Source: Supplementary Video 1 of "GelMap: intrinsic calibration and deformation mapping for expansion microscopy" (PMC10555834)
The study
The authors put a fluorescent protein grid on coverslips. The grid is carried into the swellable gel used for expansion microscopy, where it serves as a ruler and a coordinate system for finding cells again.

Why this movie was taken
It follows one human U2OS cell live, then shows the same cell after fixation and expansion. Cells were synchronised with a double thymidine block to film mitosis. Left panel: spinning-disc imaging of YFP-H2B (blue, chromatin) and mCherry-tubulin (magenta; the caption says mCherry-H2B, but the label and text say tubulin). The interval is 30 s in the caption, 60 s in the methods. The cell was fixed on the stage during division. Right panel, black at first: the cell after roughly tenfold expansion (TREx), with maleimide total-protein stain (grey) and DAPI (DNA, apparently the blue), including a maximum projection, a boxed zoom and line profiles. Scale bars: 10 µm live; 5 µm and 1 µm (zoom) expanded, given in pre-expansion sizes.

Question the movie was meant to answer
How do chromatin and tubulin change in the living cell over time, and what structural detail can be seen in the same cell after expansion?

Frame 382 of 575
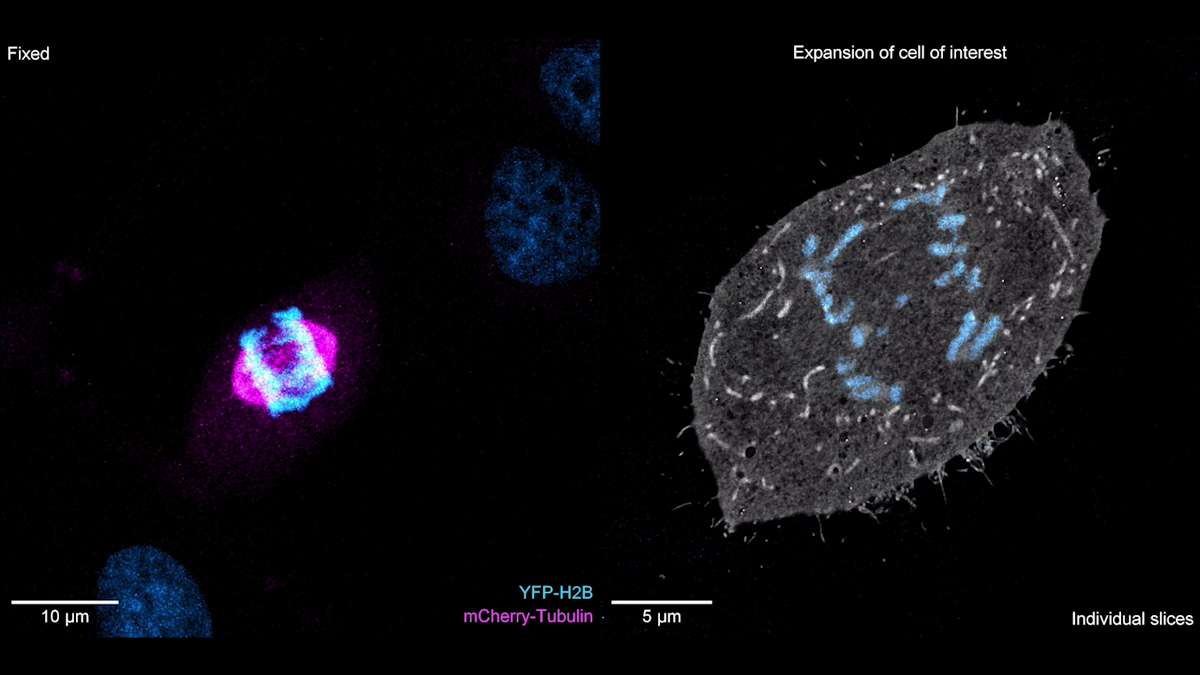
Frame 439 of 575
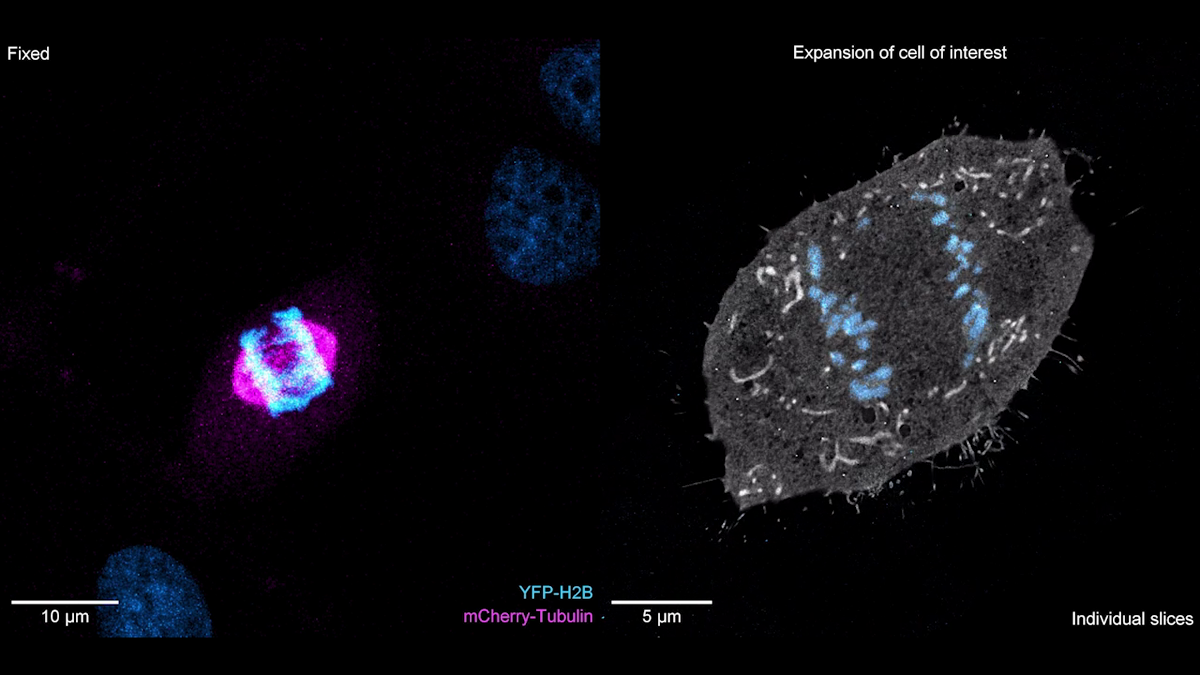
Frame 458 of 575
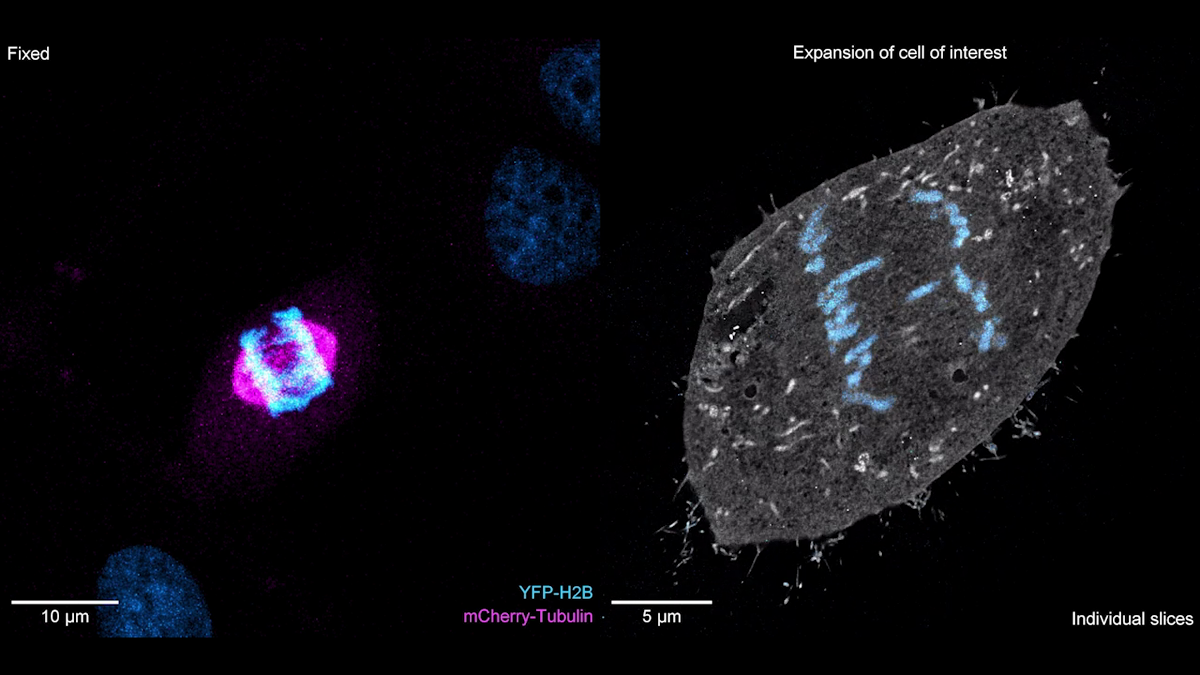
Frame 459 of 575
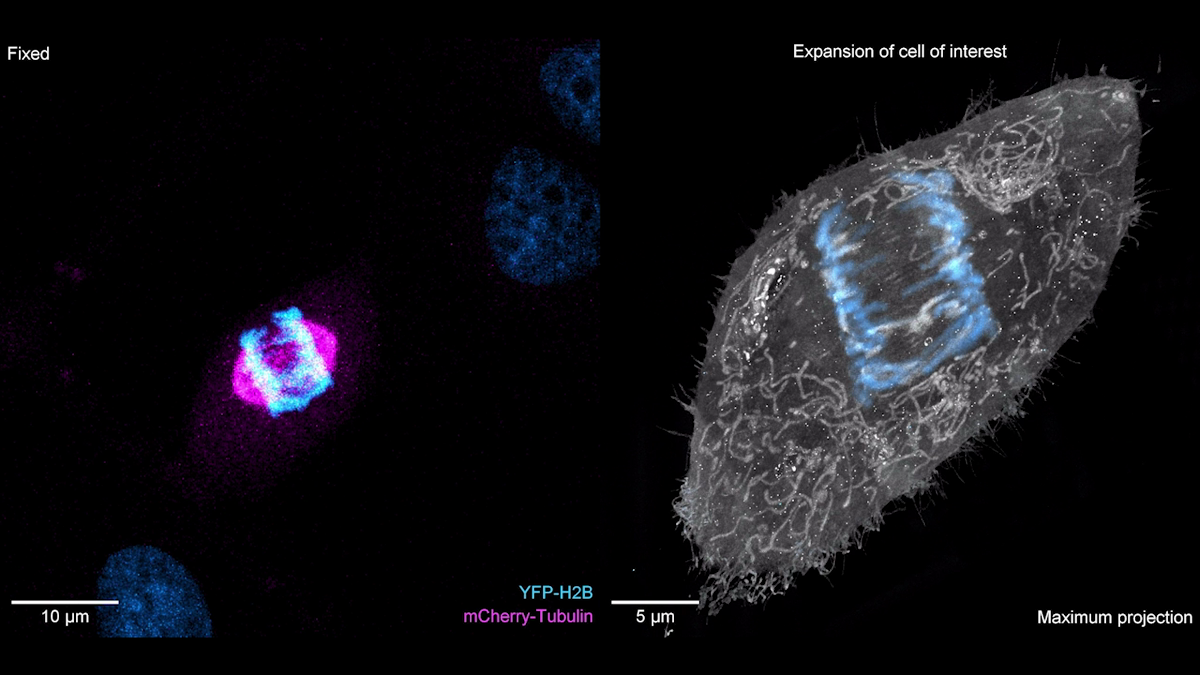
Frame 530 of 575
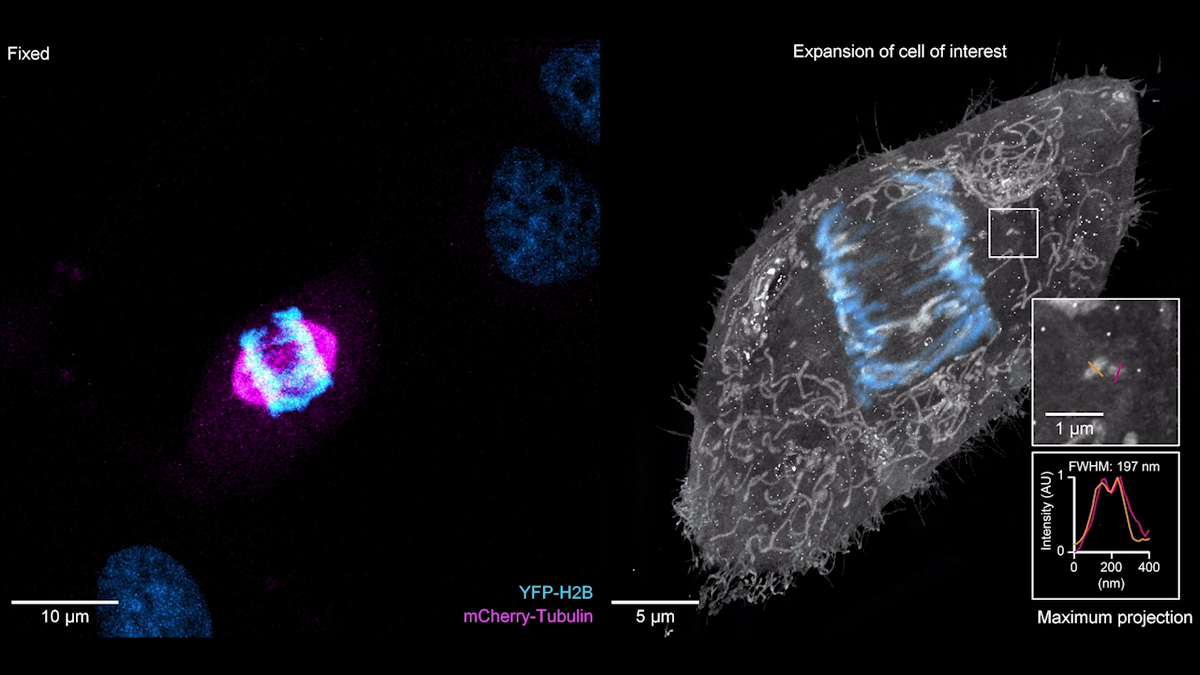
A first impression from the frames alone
A thick, protein-rich, largely DNA-free strand crosses the anaphase gap. Seen: in the projection a curved strand about 5 µm long crosses most of the gap. It is as bright as mitochondria or brighter, carries little DAPI, and its ends approach both chromatid sets. In slices at one end of the displayed stack (413, 458), short DNA-free parallel streaks lie at about the same lateral position. Inference: the streaks may be the upper or lower margin of the strand, which would place it inside the spindle rather than well above or below it. Known: the spindle interior is normally poor in mitochondria, and midzone bundles are compacted by PRC1 and KIF4A mostly later than this. A mitochondrion trapped between separating sisters, an unusually dense early midzone bundle, or a protein-coated chromatin thread would each be notable. An organelle lying over the spindle is the ordinary alternative.

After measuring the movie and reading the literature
Strand across the anaphase gap is probably chromatin
In the one expanded dividing cell shown, a bright protein-stained strand between the separating chromosome sets looked almost DNA-free, but it overlies a band of histone-labelled chromatin seen in the same cell before expansion and carries weak DNA stain, so it is probably late-separating chromosome arms, although its depth could not be tested.

What cannot be tested comes first. There is one strand, in one cell, and no depth view through it. Everything below is a lateral match.

A U2OS cell was filmed, fixed in early anaphase and expanded. The projection shows a bright strand between the two chromosome sets. The first reader called it largely DNA-free and offered a mitochondrion, a midzone bundle or a chromatin thread.

The strand is real: about 4.7 µm by the expanded scale bar, clearly brighter than the gap and frayed in the middle. It appears unlabelled in Fig. 3d. It is missing from the displayed slices and from Extended Data Fig. 7b. The streaks in frame 413 resemble those the authors label midzone, and nothing ties them to the strand.

Its DNA stain is weak but mostly present. Mitochondria of equal brightness give a blue excess near 1.3; the strand gives 7-33 along most of its length, with a DAPI ridge at 30 of 36 points. One lobe of its central blob is at the no-DNA level.

The main evidence is the same cell before expansion. H2B shows chromatin crossing the gap below an open hole, and the separate grid image agrees. I registered H2B to DAPI without using the strand (r = 0.88). H2B on the strand averages 197, against 0.7 in the hole and 88 below it. Of 155 copies shifted within the gap, 1 matches its minimum, and none matches both its mean H2B and its median DAPI.

Several measurements go the other way. A small DAPI-free donut also overlies the H2B band (118-125), so overlap alone does not prove chromatin. Four DAPI-positive rods in the gap have low H2B (37-79), so the images do not match arm for arm. The H2B band is wider than the strand and peaks 0.57 µm to one side. The scale bars disagree by about 1.34-fold. Tubulin has no sharp ridge there, but at low resolution.

I put chromatin at about 0.75, most likely late-separating arms, and an organelle lying over the band at about 0.13. Why DAPI is weak, and whether the arms were entangled or only late, is untested.

Stretched or bridging anaphase chromatin is known: volume EM of human cells describes stretched chromatids in one anaphase, and bridges are called typical of cancer lines. What is left is one unremarked example in a live-then-expanded cell. An xz view with raw DAPI would settle it.

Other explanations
(1) Mitochondrion or other organelle over, under or inside the spindle, overlying the chromatin band: about 0.13. For: brightness like mitochondria; the donut shows that a DAPI-poor object can overlie the band; the blob's lower lobe lacks DAPI. Against: frayed uneven outline unlike smooth tubules; DAPI ridge at 30 of 36 points. Missing test: xz or TOM20.

(2) Dense early midzone microtubule bundle: about 0.06. For: runs roughly along the spindle axis, with real midzone streaks near. Against: tubulin has only a shallow shoulder there (117-145 within about 0.9 µm) and is higher in the open gap (160), where maleimide shows only faint streaks. The shoulder tracks H2B and could be bleed-through; the tubulin image is diffraction-limited, so this is weak evidence. Missing test: tubulin or PRC1 after expansion.

(3) Special protein-coated, DNA-poor thread (ultrafine bridge): about 0.05. Against: ultrafine bridges lack histones and usual DNA-dye signal (established knowledge), while the strand overlies H2B and has some DAPI. Missing test: PICH or BLM.

(4) Stitching, debris or projection artefact: about 0.01. It is in both the movie and the printed figure, but both are renderings of one data set.

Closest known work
Nearest, opened in passages: PMC11346515, volume EM of human RPE1 anaphase; one cell (Anaphase 3) had much longer, thinner chromatids that the authors hypothesise are stretched, likely by persistent catenation at or near telomeres. Same: chromatin stretched in a human anaphase. Differs: EM, another line, no live history. Left as new here: only one unlabelled example seen live with H2B and then as a total-protein image after expansion.

PMC10509460 (opened, passages): live H2B imaging in U2OS and other lines; severe SiR-DNA bridges, contrasted with chromatin bridges typically occurring in cancer cell lines. Differs: dye-induced, not expanded.

PMC10435969 (opened, passages): live imaging plus electron tomography of telomere tethers in crane-fly spermatocytes, with a dark chromatin-like part. Differs: meiosis, insect.

PMC2938479 (not opened; abstract opening): yeast sisters separate from centromere to telomere with stretching and recoiling.

PMC8887890 (opened, passages): TREx method with total-protein stain in U2OS; no mitotic chromosomes in the passages found.

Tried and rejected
Finding the strand in the shown slices: absent, so no depth from the movie. Feature matching of slices to projection: failed, function missing. First registration script: no output, rerun. Frame 413 streaks as the strand's margin: not supported. Tubulin ridge under the strand: only a shallow shoulder. My first shift test (14 of 672 as bright) used many positions outside the gap; replaced by 155 in-gap positions. Treating H2B overlap alone as proof of chromatin: dropped, because the DAPI-free donut also overlaps H2B. Scale-bar disagreement of about 1.34-fold: noted, not resolved.

